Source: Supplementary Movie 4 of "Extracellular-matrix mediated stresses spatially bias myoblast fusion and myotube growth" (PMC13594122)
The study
The authors grow primary skeletal muscle progenitors from the hindlimbs of 11-day-old wild-type chicken embryos on soft silicone gel (PDMS, 15 kPa) coated with fibronectin. They ask how the collective orientation of the cells, and the mechanical forces they generate, relate to myoblast fusion.

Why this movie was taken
It is a general view of the labelled culture, with no inhibitor mentioned. Cells were transduced with a lentivirus encoding Lifeact-NeonGreen (F-actin, green) and tdTomato-Myl9 (non-muscle myosin-II light chain, magenta) under a ubiquitous promoter; expression varies from cell to cell. Low-dose Hoechst marks nuclei (blue). Overlap of green and magenta looks white. Imaging began after the switch to differentiation medium. Single panel, wide-field microscope, 10x objective, one frame every 10 min; the printed clock runs from 00:20 to 48:00 h. Scale bar 200 µm.

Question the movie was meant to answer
How do the shape, arrangement and cytoskeletal labelling of the cells change, if at all, over two days in differentiation medium?

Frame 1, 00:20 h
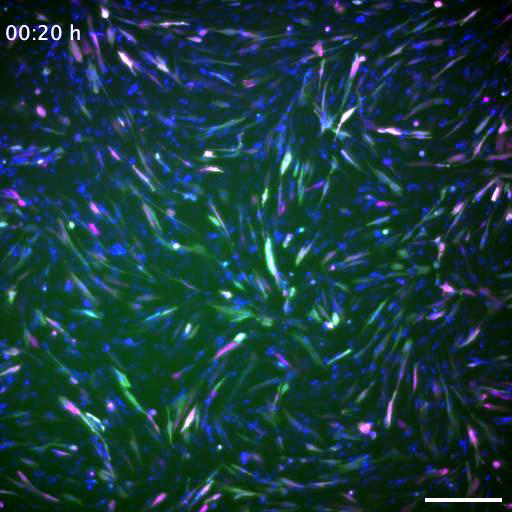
These chicken myoblasts are at the start of differentiation: a crowded sheet of mostly separate, spindle-shaped cells that have already lined up with their neighbours. Myoblasts are the mononucleated precursors of skeletal muscle. In other work, withdrawing growth-promoting medium makes them leave the cell cycle, elongate, adhere side by side and fuse into multinucleated myotubes. Actin filaments and non-muscle myosin II supply the tension, which fibronectin adhesions pass to the soft gel and cell contacts pass to neighbours. The experiment asks how this shared orientation and force relate to fusion.

Most labelled cells are tapered and roughly 50–100 µm long. Neighbours run parallel over a few hundred micrometres, but the direction turns across the sheet, so cells form curved streams that meet at misaligned spots, as in the close-up, where several converge in a star. Such patchy order probably arises from crowding and contact guidance between elongated cells. Hoechst-stained nuclei fill the spaces between bright cells, so many cells carry little reporter. The ratio of Lifeact to Myl9 also differs between cells, which probably reflects uneven transgene expression more than differences in contractility. A few compact, rounded cells could be dividing, loosely attached or dying. No clear long myotube is visible, although wide-field overlap could hide early fusion.

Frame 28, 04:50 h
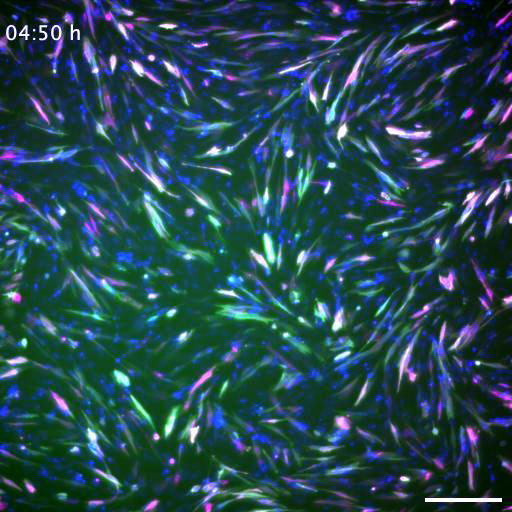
The myoblasts keep reshaping and sliding past one another, yet the sheet holds the collective pattern it started with. The curved streams, and the spots where they meet at odds, stay in roughly the same places while individual labelled cells shift and extend or shorten. Orientation is therefore a property of the crowd, probably maintained as each cell aligns with its neighbours. Many cells, notably in the right-hand streams, now look longer and more sharply outlined in Lifeact and Myl9. That may reflect actomyosin bundling during spreading, but rising reporter expression or better focus would also brighten them.

The long Lifeact-rich cell near the centre stays extended for about three hours, then shortens by roughly 04:00, leaving a compact spindle beside a Myl9-richer cell. Tail retraction is likely, and the earlier length may partly have been two overlapping cells. Nothing here demonstrates fusion: most labelled cells remain separate spindles, with scattered rounded ones, and no clear myotube has formed.

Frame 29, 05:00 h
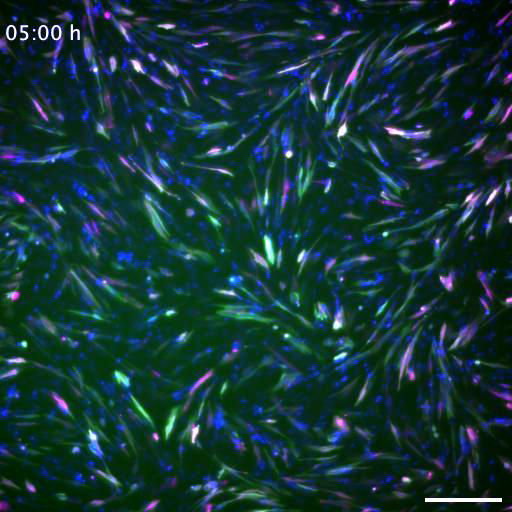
Over these ten minutes the myoblast sheet barely changes. Nearly every labelled spindle keeps its neighbours, length and direction, and the streams still meet at the same misaligned spots. Remodelling a whole spindle, or turning a stream, therefore takes longer than ten minutes here. That fits cells held by fibronectin adhesions and crowded by neighbours, with actomyosin tension probably balanced against the gel and adjoining cells. A few cell edges and tips shift slightly, as expected of crawling cells, but no labelled pair clearly merges.

Lifeact, Myl9 and the nuclear Hoechst signal all drop together by about a third, background haze included, while cell outlines stay sharp and in place. A step shared by three unrelated labels in one interval points to exposure or display scaling, not to lost focus and not to actin or myosin loss. It also weakens the earlier suggestion that brighter, sharper outlines by 04:50 reflected actomyosin bundling; brightness alone cannot settle that.

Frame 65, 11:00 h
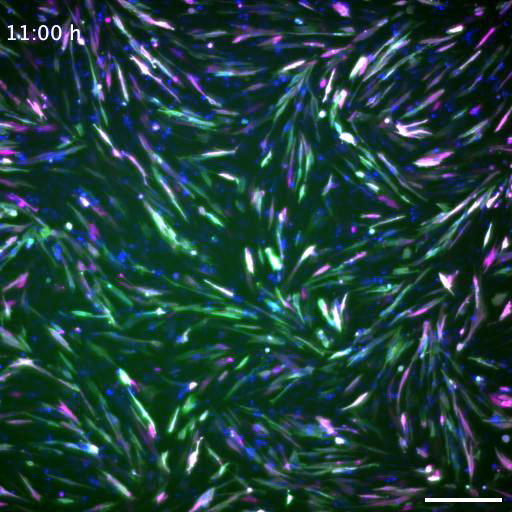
The myoblasts are tightening their local order without rearranging the larger pattern. Over six hours the streams and the misaligned spots between them stay roughly where they were, while neighbours within a stream lie more closely parallel. In the stream on the right, loosely spaced and curved cells give way to a denser bundle of straight spindles. Cells probably slide into register along their neighbours, increasing the side contacts that fusion would need.

Some spindles now lie tip to tip, forming chains of about 200 µm, and one Myl9-rich cluster in the upper right becomes finger-like from about 09:00. These could be early fusion partners, but adhesion or overlap looks the same at this resolution; no merger is clear.

Lifeact and Myl9 brighten gradually in many cells while the haze changes less. Accumulating reporter is the likely main cause, though denser actomyosin or thicker cells could contribute.

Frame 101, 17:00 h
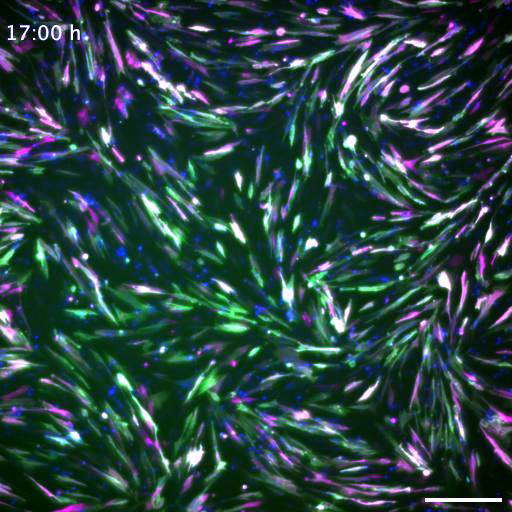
The myoblasts are condensing into better-defined streams, so the collective pattern sharpens instead of being redrawn. In the upper right, spindles straighten and pack along a curved, comet-like arc. Below it, three streams border a triangular patch that grows emptier of labelled cells. Cells probably align by contact and slide into the streams, leaving the junction poor in partners. In other aligned cultures, cells likewise gather at comet-shaped defects and leave triangular ones, although unlabelled cells could still occupy this patch.

Individual cells change faster than the crowd. A bright cell beside the arc shortens from about 14:00 and is a ball by 16:00; another, in the lower part of the triangular patch, rounds near 14:00 and then turns irregular. Cortical actomyosin contraction with loss of adhesion is likely, from division, detachment or death; no clear daughter pair settles which.

The finger-like cluster stays branched until about 16:00, then draws out into a narrow string along its stream, which resembles realignment more than fusion. Chains up to roughly 250 µm exist, but none is a proven myotube.

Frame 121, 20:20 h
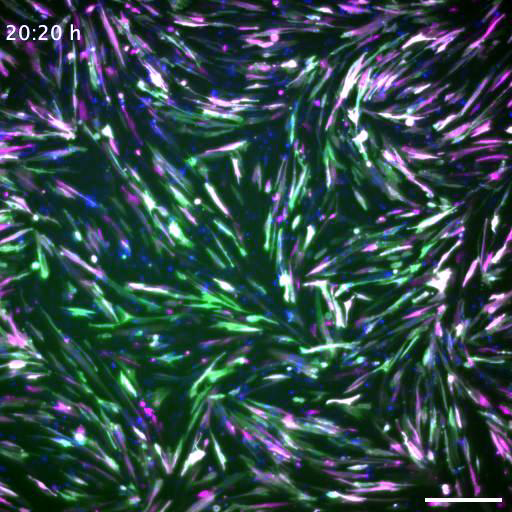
The myoblasts keep the same streams and junctions, but individual cells at the mismatched spots are changing shape, and at least one contraction proves reversible. The irregular cell in the lower part of the triangular patch draws out into a short spindle by 20:20, so it was still adherent and probably alive. The balled cell beside the comet-like arc stays compact for about two more hours, then becomes irregular and elongated from about 19:10, with small bright specks beside it. No daughter pair appears, and this long rounding makes ordinary mitosis less likely; re-spreading, blebbing or early breakdown remain possible.

Just above it, a compact cell shifts along the inner side of the arc and appears to extend a thin, Lifeact-rich process back into the stream. Bright cells crowd this comet head while the triangular patch stays sparse in labelled cells, consistent with continued sorting into streams. Branched bright shapes at the central junction could be fusing cells, but overlap explains them equally well.

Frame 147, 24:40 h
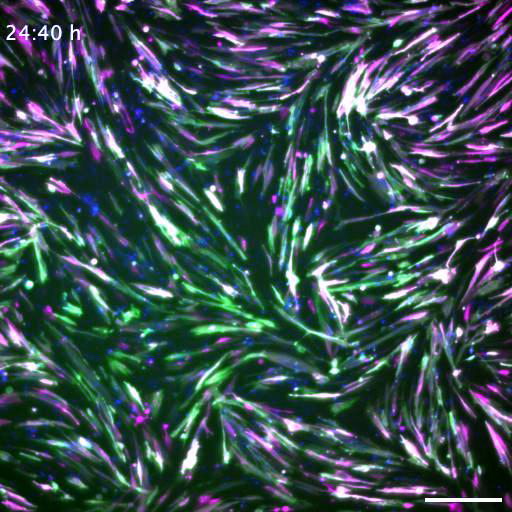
The myoblasts keep packing into fixed streams, and the comet-like arc now acts as a gathering point. Between about 21:00 and 24:40, bright spindles at its head crowd into a dense, finger-edged bundle, and the compact cell that shifted along the arc becomes hard to separate from it. Cells probably slide in along converging neighbours and pile up. That raises contact, which could favour fusion, but stacked cells would blur together in the same way.

From about 23:10, a slender spindle or chain reaches into the triangular patch from its lower edge, so the patch remains passable to cells. Near the central junction, a Lifeact-rich strand of over 200 µm appears by 24:00; it is a myotube candidate, but nuclei cannot be assigned to it.

The cell below the comet head is compact again, with short arms, so its earlier elongation did not lead to re-spreading. Farther right, compact bodies trail thin, beaded threads by 24:40, probably retraction fibres left as cells pull in.

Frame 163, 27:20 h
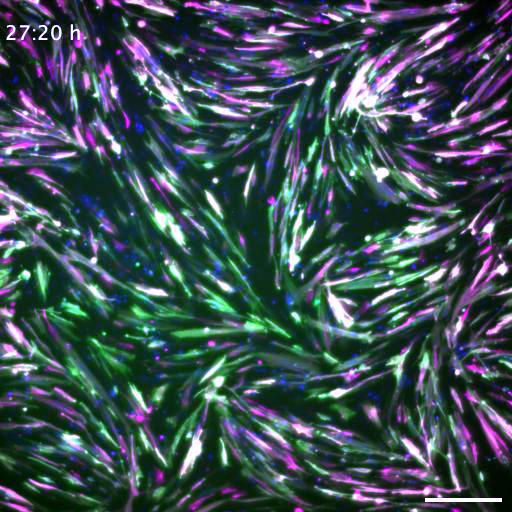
Several myoblasts let go, shorten or fold together within unchanged streams, while broad, pale bodies that may be early myotubes become easier to see. The slender chain in the triangular patch parts around 26:00 to 26:30. Its inner piece shrinks to a faint remnant while the rest withdraws to the patch edge, so it was probably two or more adhering cells with few partners there. Beaded threads farther right disappear by about 26:00, supporting retraction.

The thin Lifeact-rich strand near the central junction loses its side branch and becomes a broad, paler, smooth body. A second pale body of roughly 150 µm lies in the stream below the junction, and a third becomes clearer along the stream bordering the patch. In close-ups of the same labelled culture from this study, fusing cells mix their labels and leave just such wide, pale, smooth bodies. Fusion is therefore a good explanation here, although flattening or overlap could look alike at this resolution.

At the stream tip, splayed fingers close into one wedge, through bundling or fusion. The compact cell below the comet head travels roughly 70 µm toward the patch without elongating, by crawling or being carried.

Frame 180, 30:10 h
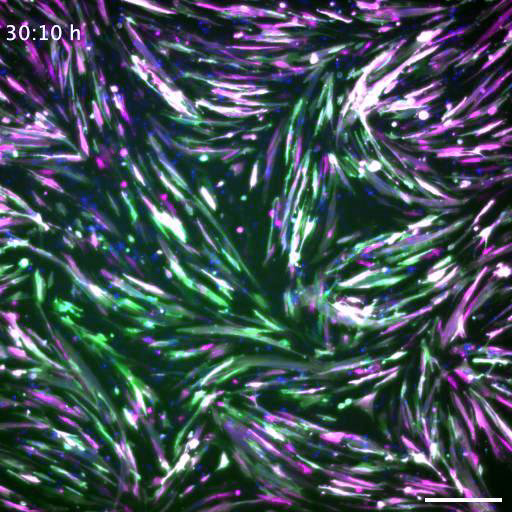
The myoblasts now look more like fusing muscle, though at least one cell still appears to be dividing. The pale body in the stream below the central junction lengthens from about 150 to nearly 300 µm and becomes a curved band following its stream. From about 28:40 a Lifeact-rich spindle lies in line with one end, and by 30:10 its signal grades smoothly into the band. Sharing of contents after fusion would do this, but a spindle sliding over the band could look similar, and nuclei cannot be assigned. The other pale body, nearer the junction, is lost to view beneath the turning wedge of cells. A Myl9-rich body in the right-hand stream also becomes broad and smooth, with a splayed end that probably marks spreading or a second overlapping cell.

In the sparse gap below that stream, a flat Lifeact-rich cell rounds by 29:40 and is a touching pair by 30:10, probably mitosis, so some cells remain cycling; they could be non-muscle cells. Its Myl9-rich neighbour spreads into a triangle, lacking an aligned stream to confine it.

The wedge at the stream tip reopens into fingers while turning along the stream, favouring bundling over fusion there. The comet head links into its lower arm.

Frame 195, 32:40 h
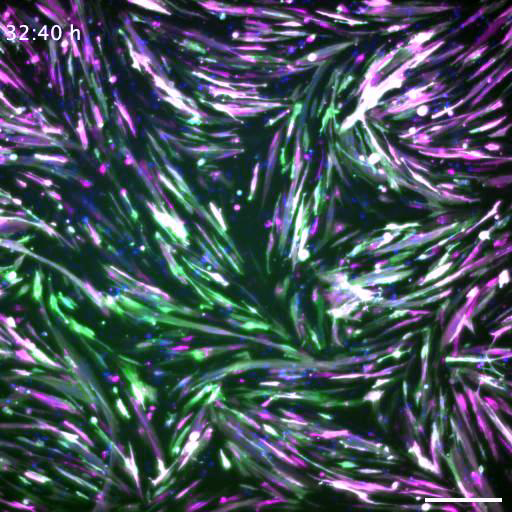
The myoblasts are consolidating contacts in some bundles while others come apart, with the streams themselves unchanged. At the comet head, splayed fingers draw into a thicker, smoother forked body, whose tip pushes past the bend by 32:20. Actomyosin-driven packing is likely; fusion is possible, but the labels saturate and hide internal borders.

The fingered group at the tip of the stream below goes the other way: it compacts by about 31:00, opens a gap near 31:50, then becomes ragged and branched. That strengthens the view that it was a bundle of separate cells, now perhaps losing adhesion or being pulled apart.

In the sparse gap, the touching pair draws apart at about 30:30, and both parts flatten from 30:50. Daughter cells re-spread in this way, so mitosis becomes the firm reading there.

On the far right, a Lifeact-rich spindle advances steadily, its leading end gaining roughly 70 µm into the star-like junction. Thin threads around its rear could be retraction fibres or neighbouring processes.

The pale band below the central junction persists, and another smooth strand of about 300 µm is clearer at the far left. Their persistence favours myotubes, but no merger is resolved.

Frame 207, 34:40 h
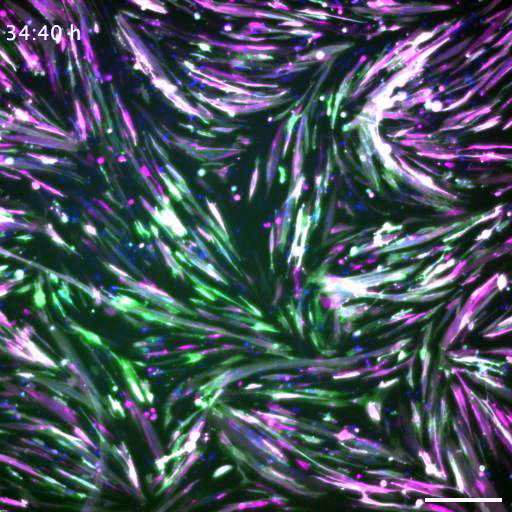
The myoblasts piled at the comet head begin to move as a group toward the comet's tail. From about 33:00 the inner edge of the bundle leaves its place, and by 34:40 it has moved roughly 40 µm while the cells keep lying across the direction of travel. Until about 33:40 the thick body still points outward past the bend; by 34:20 its tip has faded and a smooth crescent runs into the lower arm, where a rounded cell becomes hard to separate from it. Contraction along the curve could pull it inward. In aligned sheets of mouse C2C12 myoblasts, flow at comet-shaped defects is directed toward the tail, as expected of a contractile sheet [PMC10019763]. The upper end looks fingered again by 34:40, favouring separate cells over fusion.

At the tip of the stream below, the ragged threads disappear by about 33:40 and the group smooths into a wedge with a Lifeact-rich fan in front, probably a spreading edge. My earlier suggestion of lost adhesion now looks too strong: the disorder was temporary.

On the far right, the Lifeact-rich spindle stops advancing near 33:00 and its tip draws back slightly, while branched processes or neighbours become clearer at its rear. The pale band below the central junction persists.

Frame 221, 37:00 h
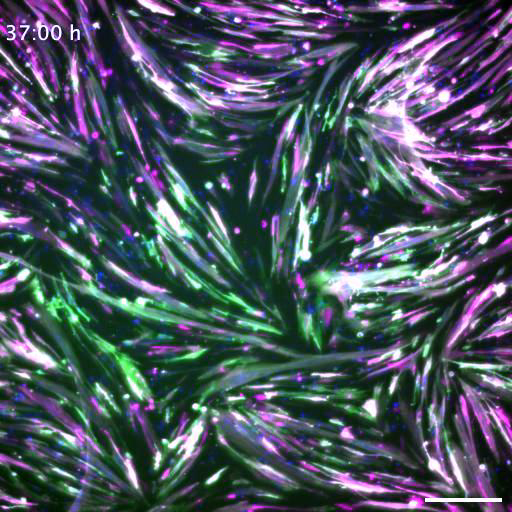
The cells gathered at the comet head keep travelling toward the tail, leaving other cells exposed behind them. The bright Lifeact- and Myl9-rich crescent shifts 60–80 µm farther inside the arc in this interval and flattens, moving at a steady pace of roughly 30 µm per hour. Behind it appears a fan of paler, smooth, elongated bodies that converge at the old head. They may be underlying cells now uncovered, stretched cells or early myotubes.

Two mechanisms fit. A bundle under actomyosin tension would shorten across its own curve once adhesion at the bend yields. Alternatively, the crowded head cells may be climbing over the tail: in C2C12 sheets, cells piled at stationary comet-shaped defects migrate as a second layer over the tail cells, keeping their orientation so that the two layers cross [PMC10019763]. The steady advance, with cells still lying across their path, favours the second, but wide-field imaging cannot tell which cells are on top.

By 36:40 the lower arm frays into separate strands, so the smooth crescent was largely a bundle of distinct cells rather than one fused myotube.

Along the stream bordering the triangular patch, paired bright strands draw together into a narrower body with a rounded end, by adhesion, contraction or possibly fusion. The long pale band below the central junction persists, and the wider stream pattern holds.

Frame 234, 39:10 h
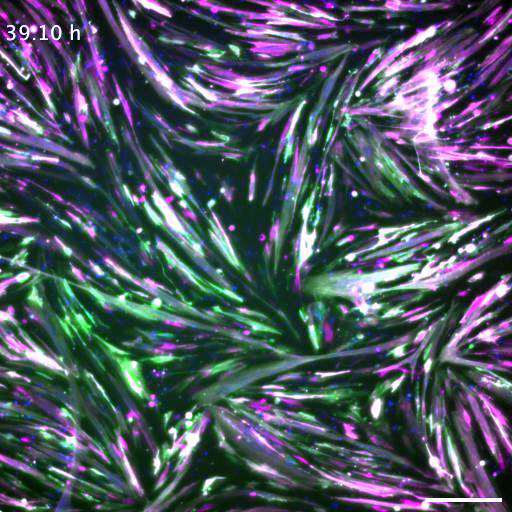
The comet is turning into two crossing groups of cells that move in opposite directions. The bright bundle from the head advances roughly 70 µm farther toward the tail and straightens into a ragged bar rich in Lifeact and Myl9, still lying across its path. At the same time a Myl9-rich strand on its head side pushes the other way: from about 38:00 its free tip gains some 50–60 µm and reaches the old head by 39:10. A moving tip means this strand was not simply pulled out between fixed ends. Below, other tail strands run across the line of the bar at nearly right angles. This is the arrangement seen when C2C12 head cells migrate over tail cells that crawl beneath them [PMC10019763], so a second layer now explains the movement better than a contractile cable. Which layer is on top is not resolved.

The lower arm leaves a pale band with a thin beaded thread that stays in place, probably a retraction fibre. At the tip of the next stream, the bright cluster draws back, exposing a smooth Lifeact-rich wedge, either spread cells or early myotubes. The once triangular cell in the sparse gap, already compact by 36:20, becomes a taller oval, probably through loss of side adhesion. The pale band below the central junction now reaches about 500 µm if its thinner continuation belongs to it.

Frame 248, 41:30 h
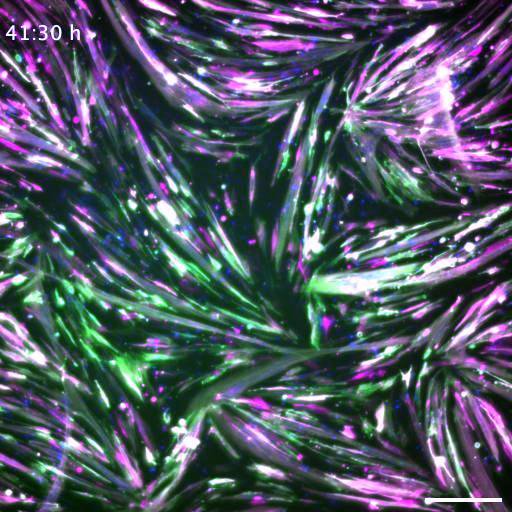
The two crossing groups at the comet keep separating into a front and a fan. The bar of former head cells moves about 45 µm farther toward the tail, while more straight, Myl9-rich strands become visible behind it, radiating from a focus at the old bend that brightens from about 40:20. The fan could be tail cells that have reached the old head beneath the bar and adhere there, or cells stretched between the two; both would show straight strands. Below, Myl9-rich strands lie across the bar's lower end and stick out on both sides of it, so two sets of cells overlap there at a steep angle. That supports a second layer sliding over the first. Some strands could be early myotubes, but their separate, splayed ends favour individual elongated cells.

The Lifeact-rich bundle below the head loses its smooth link to it and shortens into a ragged patch by 41:30, so it was probably several cells rather than one myotube. At the tip of the next stream, the pale wedge narrows into a brighter, blunt-ended body as the cluster behind draws into line. A spreading edge is probably contracting and bundling there, although fusion remains possible.

In the sparse gap, the oval cell stretches into a ragged, longer body, giving no clear sign of division. The long pale band persists.

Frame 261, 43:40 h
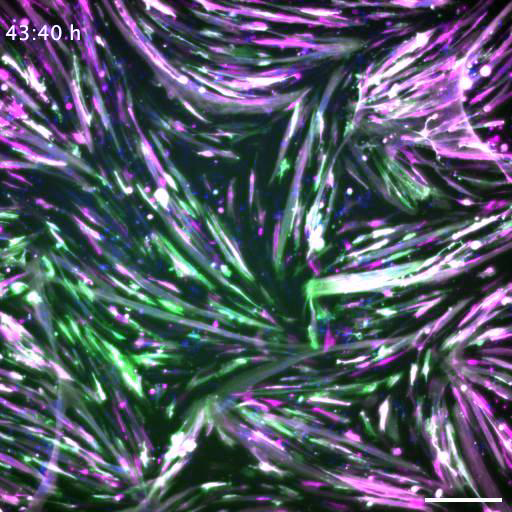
The former head cells now advance as a sheet with a taut free edge, crossing over or under the aligned cells of the comet's tail. Through about 41:30 the bar is thick and ragged; by 42:30 its front is a thin, smooth Lifeact- and Myl9-rich arc bowed toward the old head, and it moves only about 40–50 µm farther. In other cell sheets, a free edge pinned at its ends takes this shape when actomyosin tension along it balances pull from the cells behind. Myl9-rich tail strands run unbroken across the arc's lower part, which fits two layers at a steep angle better than one stretched sheet. A large rounded cell, already separate earlier, stays just ahead of the edge as it advances, as if swept along, and another sits on the edge itself.

At the old bend, the single focus spreads into an edge and thin, beaded threads appear below it, so adhesion there is probably rearranging.

The blunt-ended body at the next stream's tip becomes straighter and smoother, making it a better myotube candidate, though a tight bundle could look the same. A broad, pale, even body becomes clear along the stream above the old head, toward its far side, and the long pale band persists; both are good myotube candidates.

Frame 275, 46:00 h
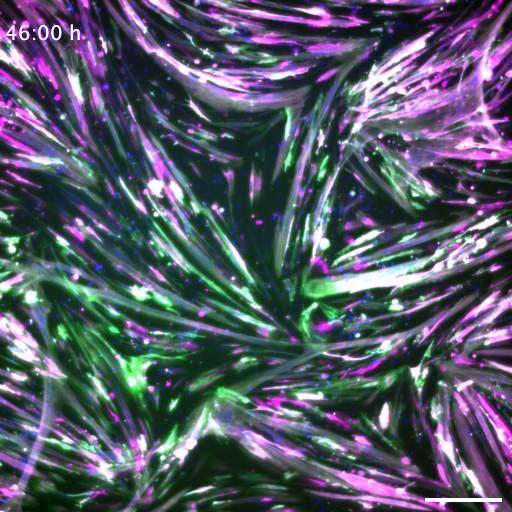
The actin-rich body at the tip of the stream below the comet head seems to lose a tether. At 43:40 its square end connects to a Lifeact-rich strand running down to the central junction. By about 44:50 that strand has separated, and from 45:10 the end is a smooth, rounded bulb while Lifeact-rich cells below it curl into a loop. Detachment would relieve pull at the corners, letting cortical tension round the tip. One continuous rounded tip strengthens the myotube case slightly, but no merger is seen.

The arc of former head cells advances roughly 55 µm farther toward the tail, and the old bend shifts perhaps 20 µm the same way, so the sheet lengthens by less than the arc's travel. The arc's lower tail is lost and its edge becomes less smooth by 46:00, so its anchoring is probably changing. A branched cell lying across the sheet stays put while the edge moves on, persists to 45:10 and is gone by 45:40, through retraction or fragmentation.

Along the stream of curved cells bordering the sparse area above the central junction, the broad pale body is now a smooth crescent of roughly 350 by 45 µm, far wider than single spindles and probably a multinucleate myotube. A Lifeact-rich cap builds at the lower end of the long pale band, probably from spreading or arriving cells. The streams persist.

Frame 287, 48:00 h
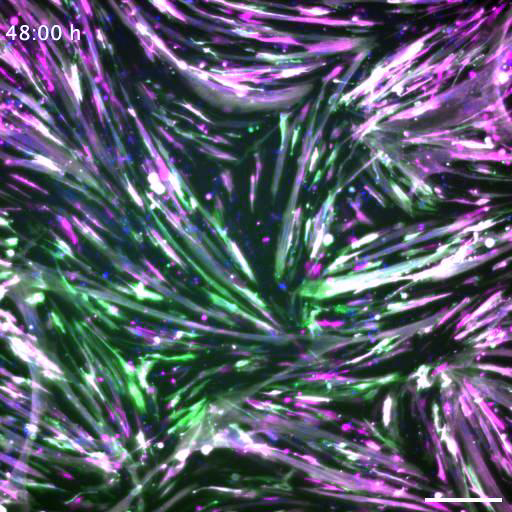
The myoblast streams keep shifting against one another through the end of the movie, and contacts at their ends keep giving way. Where the long pale band below the central junction ends, the Lifeact-rich cap slides roughly 100 µm down the adjoining bundle by 47:40 and spreads into a streaked fan. The peaked border of the empty gap beneath it relaxes into a rounded arch, probably because an anchor at the peak yielded and tension along the edge smoothed it.

Nearby, a compact Lifeact-rich patch draws out into a forked body along its stream, perhaps one cell or several. The comet-head arc advances roughly 50 µm farther toward the tail, still without slowing, and by 47:40 the strand linking the old bend to the next stream has broken up, leaving a thin thread.

The rounded tip near the central junction narrows and its body shows separate strands by 48:00, so the earlier myotube case there weakens. By contrast, the long pale band, the strand of more than 500 µm on the far left and the wide crescent along the curved stream stay smooth and evenly labelled. They are probably myotubes, since fusion in close-ups of the same labelled culture leaves bodies of this kind. The overall pattern holds, but this movie never resolves a definite fusion.

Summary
Chicken myoblasts on soft gel form a crowd whose shared direction persists while its cells move. Actomyosin, adhesion and contact with neighbours probably maintain that order; force was not measured. At 00:20 most labelled cells are separate spindles in loose, patchily aligned streams. By 11:00–17:00 they lie more nearly parallel, an arc has sharpened at a comet-shaped defect, and a triangular junction has become sparse in labelled cells. From about 21:00 cells pile up at the comet head. Long, pale, smooth bodies, probably early myotubes, become distinct from about 27:00; one is a band of nearly 300 µm by 30:10, and others reach 350–500 µm by the end. From about 33:00 the piled head cells move steadily toward the comet's tail, crossing tail cells at a steep angle and ending as a sheet with an arched edge (42:30–48:00). Elsewhere contacts give way and gaps round off. Single cells repeatedly shorten, round or re-extend, yet most streams endure.

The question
The movie answers this partly. Shape and arrangement clearly change: short, separate spindles at 00:20 become denser, straighter streams by 17:00, and long bands, crossing layers and open gaps by 39:10–48:00. Local alignment rises while the main layout is kept, although it drifts slowly and the comet head is remodelled. Lifeact and Myl9 become brighter and outline long strands and edges, but accumulating reporter, overlap or display could contribute; the one-step drop of all three labels at 05:00 is a warning. Brightness therefore cannot show more actin, myosin or force. Fusion is probable but not resolved here: the pale, even bodies match those that arise by visible label mixing in close-ups of the same labelled culture, but nuclei and membranes cannot be assigned at this magnification.

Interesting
First, the comet head gathers cells and later sends them over or under its own tail. The bundle is still until about 33:00, then travels some 350 µm at roughly 20–30 µm per hour, lying across its path, while a tail strand pushes the other way and others cross it. In C2C12 sheets, stationary comet defects split in this way into crossed layers that depend on secreted matrix [PMC10019763]. The movement and crossing are clear; which layer is on top is not. Confocal stacks, collagenase and myosin inhibition at about 33 h would test it.

Second, the long bodies are paler and smoother than their neighbours, as expected if fusion with weakly labelled cells dilutes the reporters. Companion close-ups raise my confidence to fairly high for the widest and longest, but flattened or overlapping cells could explain some. Mixing two differently labelled populations, with membrane and nuclear imaging and myosin heavy chain staining, would decide.

Third, a cell in a sparse gap rounds by 29:40, is a touching pair by 30:10, and its halves part and flatten by 30:50. This is a convincing division, so some cells may keep cycling where aligned neighbours are few, but it is one case and could be a non-muscle cell. Mapping EdU, Pax7, myogenin and a fibroblast marker against local density and alignment would test this.

